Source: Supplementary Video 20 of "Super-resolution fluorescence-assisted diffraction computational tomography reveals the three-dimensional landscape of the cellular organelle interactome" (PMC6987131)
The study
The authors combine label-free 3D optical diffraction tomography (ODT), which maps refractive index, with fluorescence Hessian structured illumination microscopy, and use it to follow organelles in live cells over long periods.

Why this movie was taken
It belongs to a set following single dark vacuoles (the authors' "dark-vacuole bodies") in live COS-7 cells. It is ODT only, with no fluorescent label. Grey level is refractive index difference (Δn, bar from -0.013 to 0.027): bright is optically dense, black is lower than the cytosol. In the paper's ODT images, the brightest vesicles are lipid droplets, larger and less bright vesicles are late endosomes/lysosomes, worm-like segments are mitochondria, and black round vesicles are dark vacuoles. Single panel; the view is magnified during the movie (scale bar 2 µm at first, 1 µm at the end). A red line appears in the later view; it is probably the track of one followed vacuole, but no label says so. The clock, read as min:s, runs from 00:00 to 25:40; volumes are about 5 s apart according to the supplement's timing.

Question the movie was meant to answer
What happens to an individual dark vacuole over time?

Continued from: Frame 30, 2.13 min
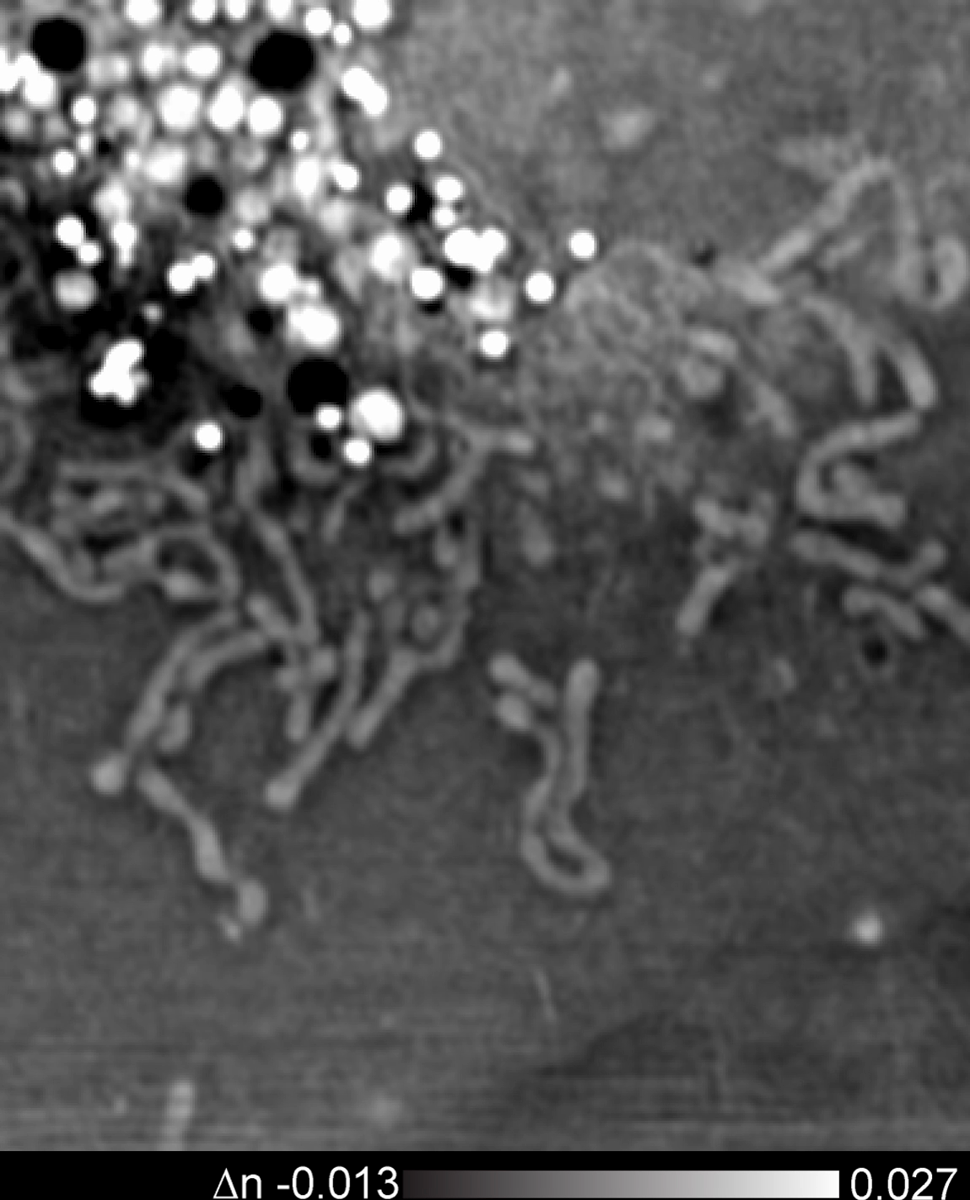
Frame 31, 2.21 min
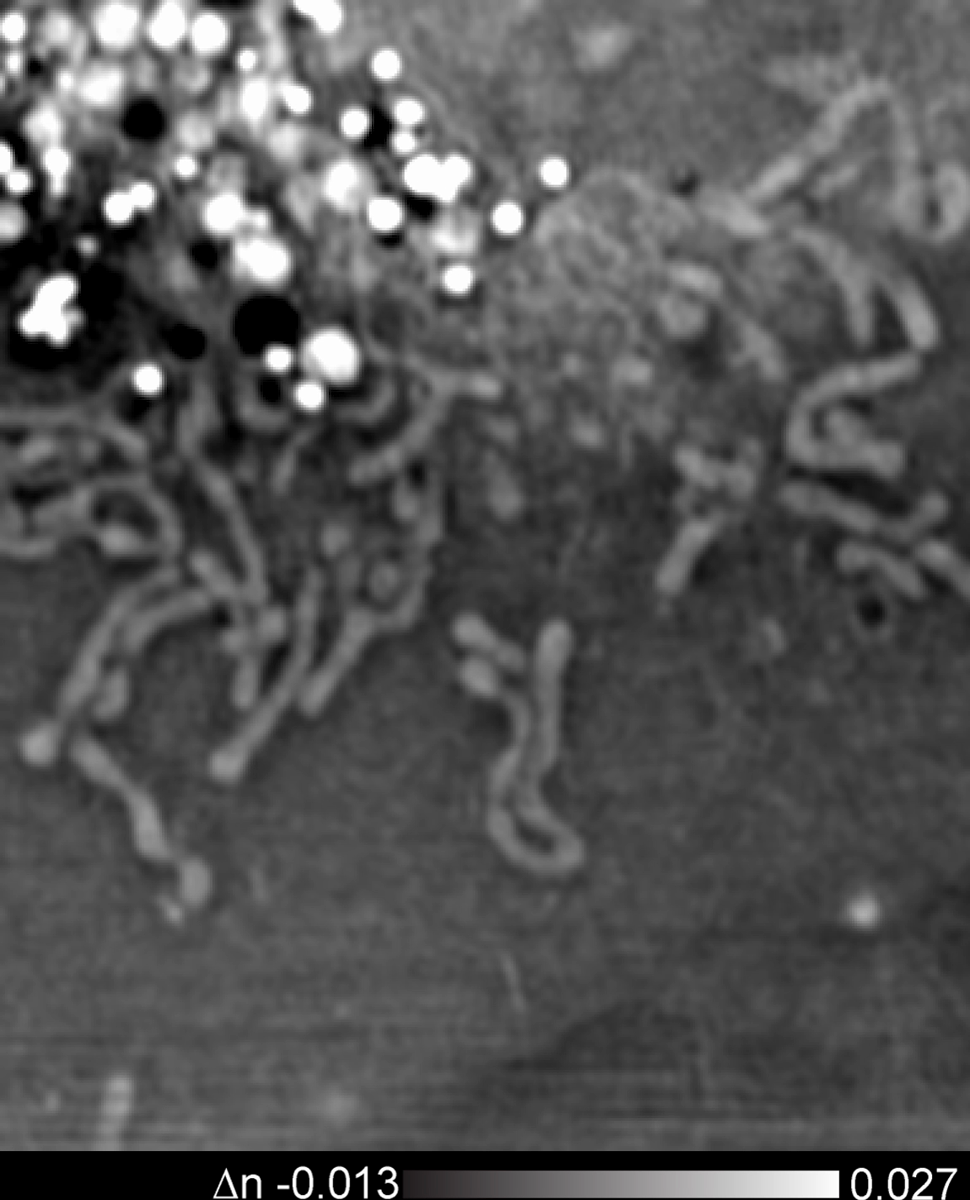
The cell is still held at its starting moment. Droplets, dark vacuoles and mitochondria keep the same shapes and neighbours under roughly another 8% enlargement, so nothing has been transported, swollen or fused.

The small isolated vacuole beyond the short mitochondria may not be the only one in the thin cytoplasm. A second, fainter dark spot lies closer to the nucleus, beside the end of a long mitochondrion. It could be another small vacuole, one lying mostly above or below this optical section, or just a low-index gap beside the denser mitochondrion. If it is a vacuole, small watery compartments would be present outside the droplet-rich region from the start, whether they formed there or were carried out earlier. A single time point cannot separate those origins. Independent movement with a persistent dark core would support a true vacuole, whereas a dark spot that always follows the mitochondrion's edge would suggest a gap or diffraction.

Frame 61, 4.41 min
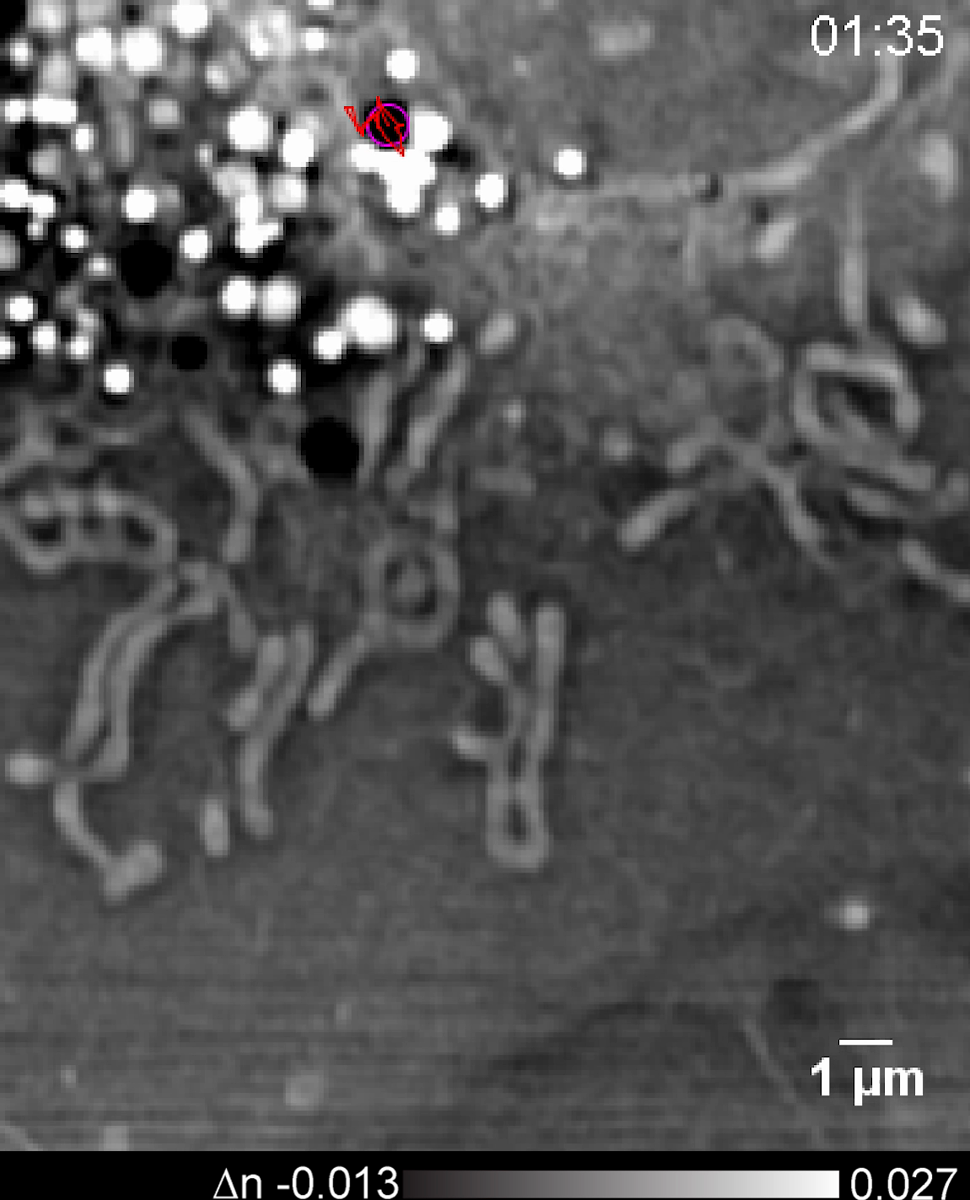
The tracked vacuole, now marked by a circle and a trail, behaves like a trapped compartment: over 95 s it shifts back and forth within about 1 µm, staying against droplets at the cluster's inner edge. That suggests caging by neighbours or tethering with brief motor pulls, and it corrects my guess that the small isolated vacuole would be followed. The isolated one instead runs about 2.5 µm outward in 20 s, greying as it goes, and is lost by 00:25. Over 0.1 µm/s in one direction fits motor transport; the fading fits leaving this optical section or shrinking.

This stretch shows the same volumes as the opening view, whose stamps ran twice as fast; the 5 s steps here match the supplement. The large vacuole's outward slip is therefore one event, not two. It covers about 2.5 µm in 45 s, then stalls between mitochondria, keeping a diameter near 1.2 µm. Its average speed, roughly 0.06 µm/s, is well below typical unloaded motor speeds, so crowding drag, intermittent pulling or pushing by neighbours are all plausible.

By 00:20 it occupies the site of the small dark body between droplets. That body could have merged, moved away or been a diffraction trough; without clear enlargement, fusion is unproven. The faint spot beside the long mitochondrion persists, modestly favouring a real vacuole.

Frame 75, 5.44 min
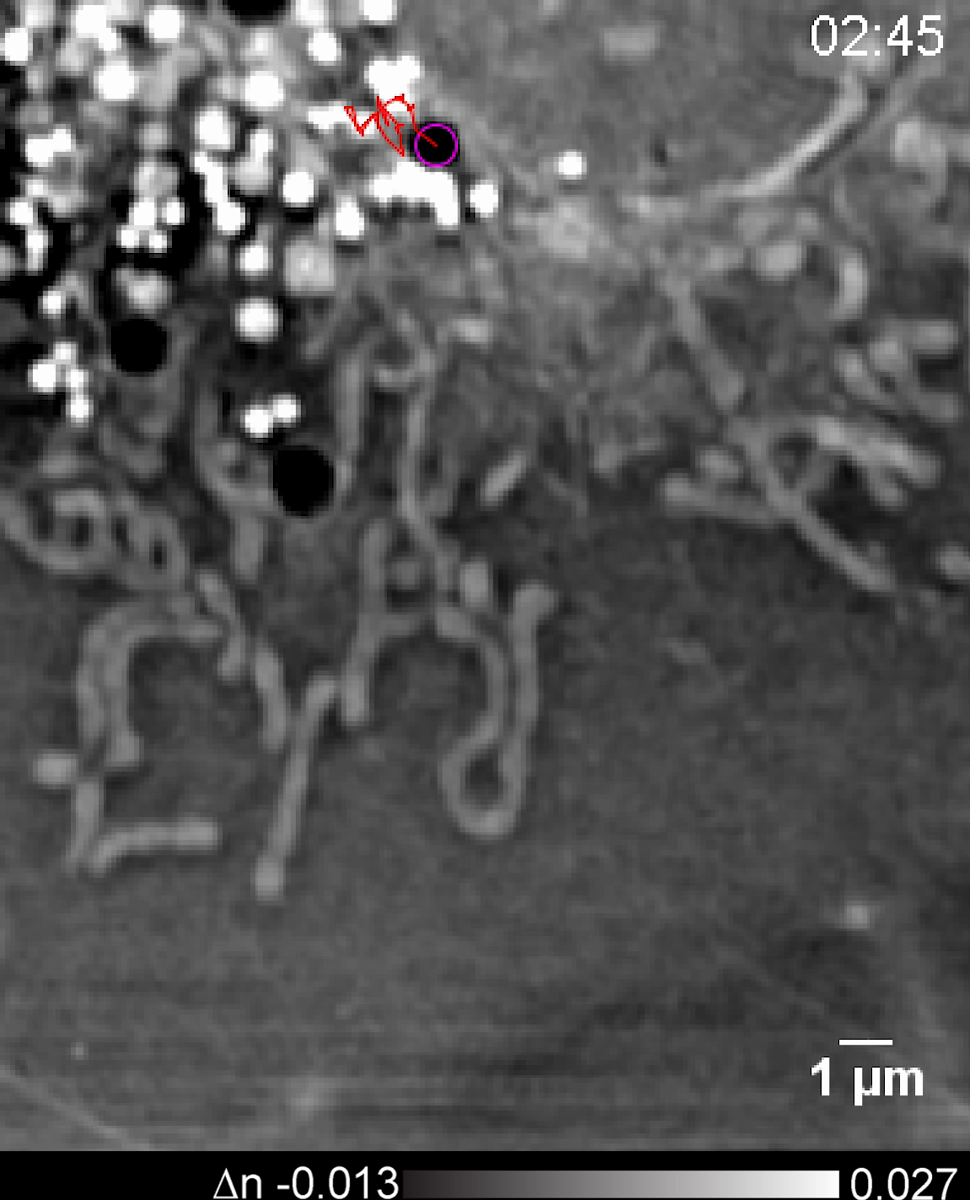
The tracked vacuole's cage seems to loosen. It drifts only about half a micrometre along the nuclear side of the droplets until 02:35, then shifts nearly 1 µm by 02:45 as nearby droplets regroup. A brief motor pull or a push from moving neighbours could explain this.

The large vacuole among the mitochondria has not fully stalled as I described; it creeps about 0.8 µm. Its neighbour within the cluster moves roughly 1.5 µm outward, mostly before 02:20. Both nearly keep their size, arguing against rapid water exchange. A smaller vacuole between them fades from 02:00. A small grey body, probably the same one, then sits over 1 µm nearer the droplets at 02:15–02:20 and is lost by 02:30. Because it retreats while the neighbour advances, fusion between those two is unlikely; leaving the optical section or collapsing fits better.

Peripherally, a short mitochondrial fragment, apparently one that separated earlier, approaches a longer mitochondrion's tip. They look continuous from about 02:00–02:20, consistent with end-to-end fusion, though close contact is possible. Beside them, another mitochondrion extends over 1 µm outward, so the organelles are being actively rearranged.

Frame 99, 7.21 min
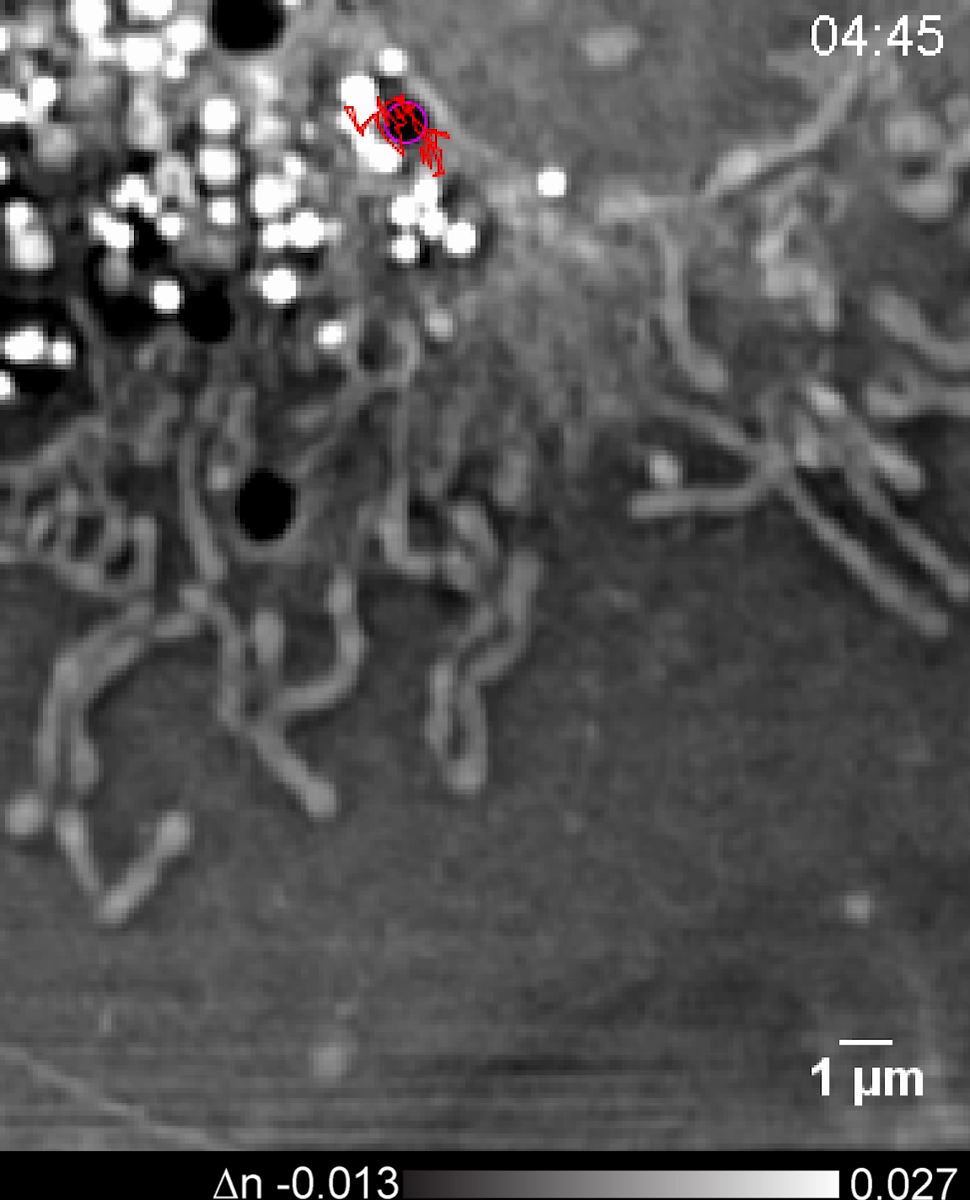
The dark vacuoles are being shuttled back and forth rather than steadily exported. The large vacuole among the mitochondria reverses, returning about 1 µm toward the cluster to touch a droplet pair by 03:45, then parting from it and moving about 1.7 µm outward, fastest after 04:25. Opposing microtubule motors could produce this, as could pushing by neighbours. Contact with the droplets leaves its roughly 1.2 µm size essentially unchanged, so there is no sign of fusion or rapid water exchange. The inner vacuole barely moves until 04:05, shifts about 1.5 µm sideways within 20 s, then edges back among the droplets.

The tracked vacuole moves under 1 µm along the droplets' nuclear side by 03:25, pauses, then returns to its earlier site by 04:25. My "loosened" cage was therefore only an excursion; local tethering or confinement fits better.

The peripheral mitochondrial pieces that seemed to join now bend together from an L into a V, favouring fusion. A neighbouring mitochondrion meets others in a Y-shaped junction by 03:40, either a new branch or a crossing, while its free tip swings sideways by about 1.3 µm between 03:10 and 04:30.

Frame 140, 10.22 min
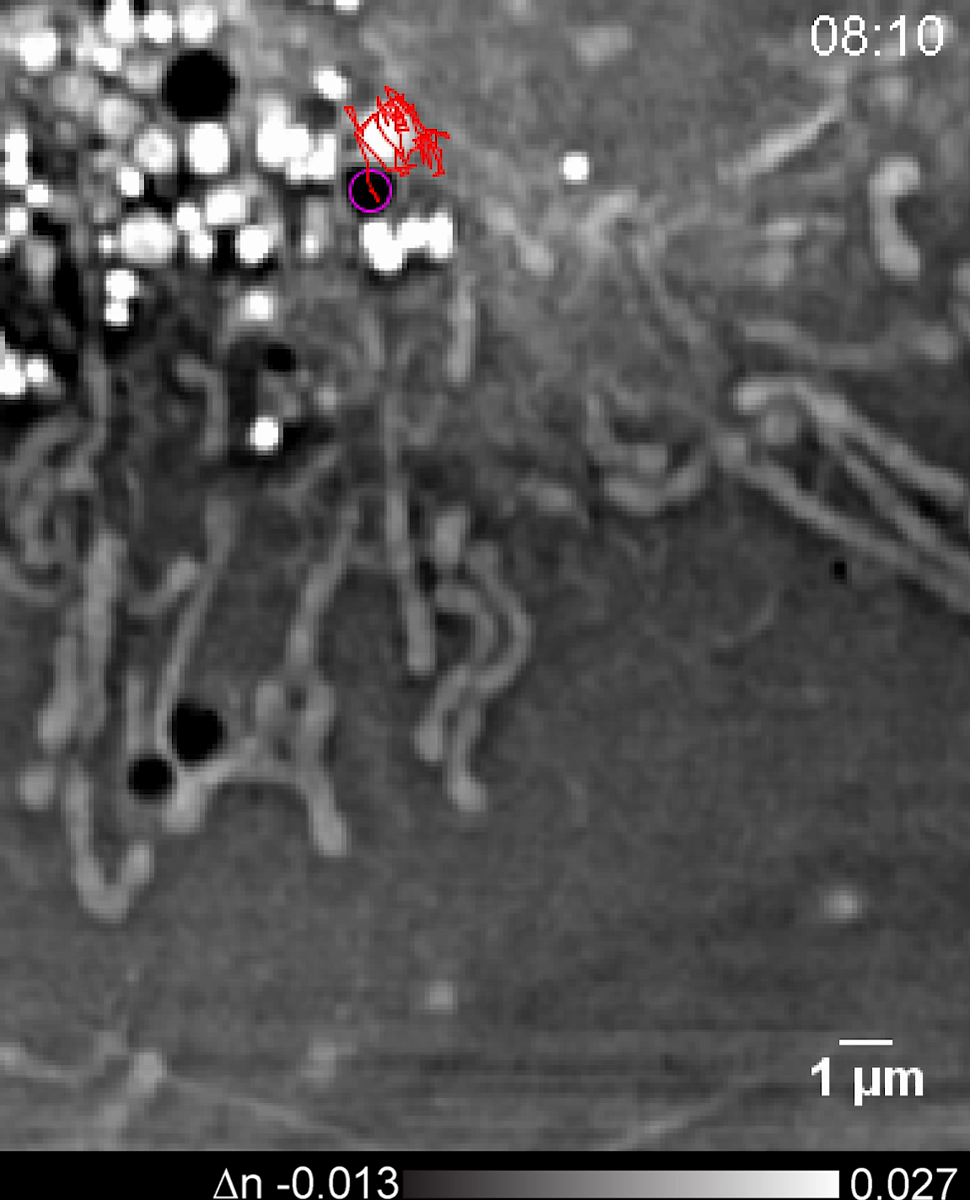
Two dark vacuoles now make sustained outward trips, so my "shuttled rather than exported" reading was too strong. The large one moves about 4 µm by 06:25, then stalls in the bend of a mitochondrion. The inner one leaves the droplets and follows the same corridor in spurts for almost 9 µm, passing the stalled vacuole by 08:10. Both follow elongated mitochondria, suggesting a shared microtubule path with net plus-end-directed pulling, though the tracks are unseen. Despite close approach, the two remain separate and do not merge into a larger body; a mitochondrial strand appears to lie between them at 08:10. Proximity alone therefore does not bring fusion.

The tracked vacuole lingers until 06:25, then slips about 1.5 µm into a neighbouring gap among droplets by 08:10, as if its confinement shifts as they rearrange.

A tiny vacuole appears beside the long mitochondria by 06:15 and moves over 1 µm; new formation or entry into this optical section could explain it. Another small vacuole becomes visible among the droplets by 06:50 and is carried about 3 µm out of the cluster by 07:20, so it reached the edge by transport rather than forming there.

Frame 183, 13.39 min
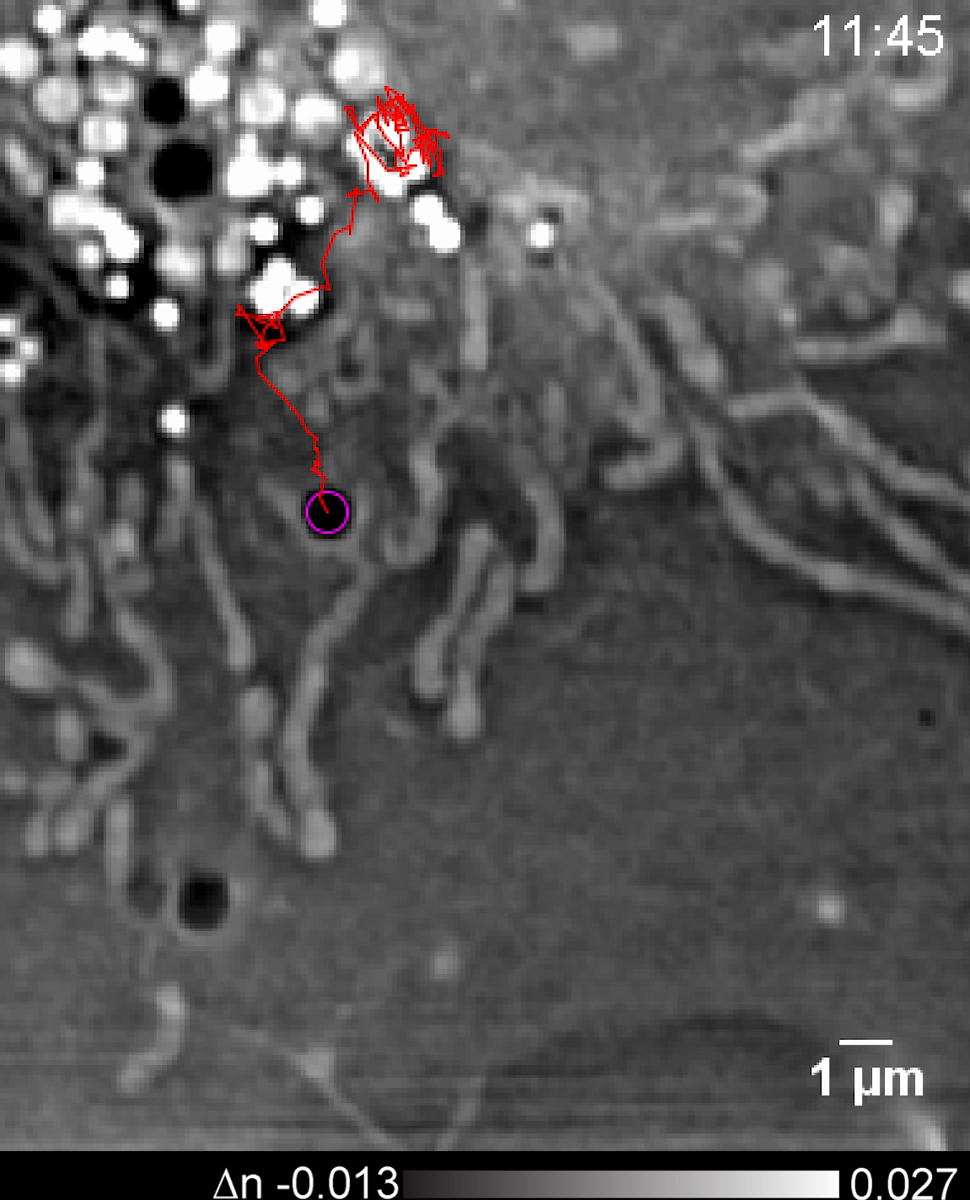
The tracked vacuole escapes its confinement and follows the others outward, supporting episodic transport rather than permanent anchoring. It travels about 3 µm through the droplets by 09:20, jitters within about 1 µm at the cluster's outer edge until 09:55, then moves roughly 3.5 µm more toward the mitochondria. These runs and pauses suggest intermittent motor pulling, probably along microtubules, with crowding or tethering between. Its size stays nearly constant.

During the pause it reaches the site of the small cluster-edge vacuole. That one was last seen at 08:45 and gone by 08:50, while the tracked vacuole was still about 2 µm away, so fusion between them is unlikely; departure from the optical section or collapse fits better.

The two leading vacuoles rearrange by 08:45. The larger is briefly stretched between mitochondrial strands and rounds again by 09:30, so it deforms without splitting. They then creep outward side by side without merging. The smaller fades first. The larger narrows from roughly 1.1 to 0.95 µm and its core is greyer by 11:45, through shrinkage, leaving focus or loss of optical contrast. The tiny vacuole beside the long mitochondria persists and moves about 3 µm outward, so it is probably a genuine compartment.

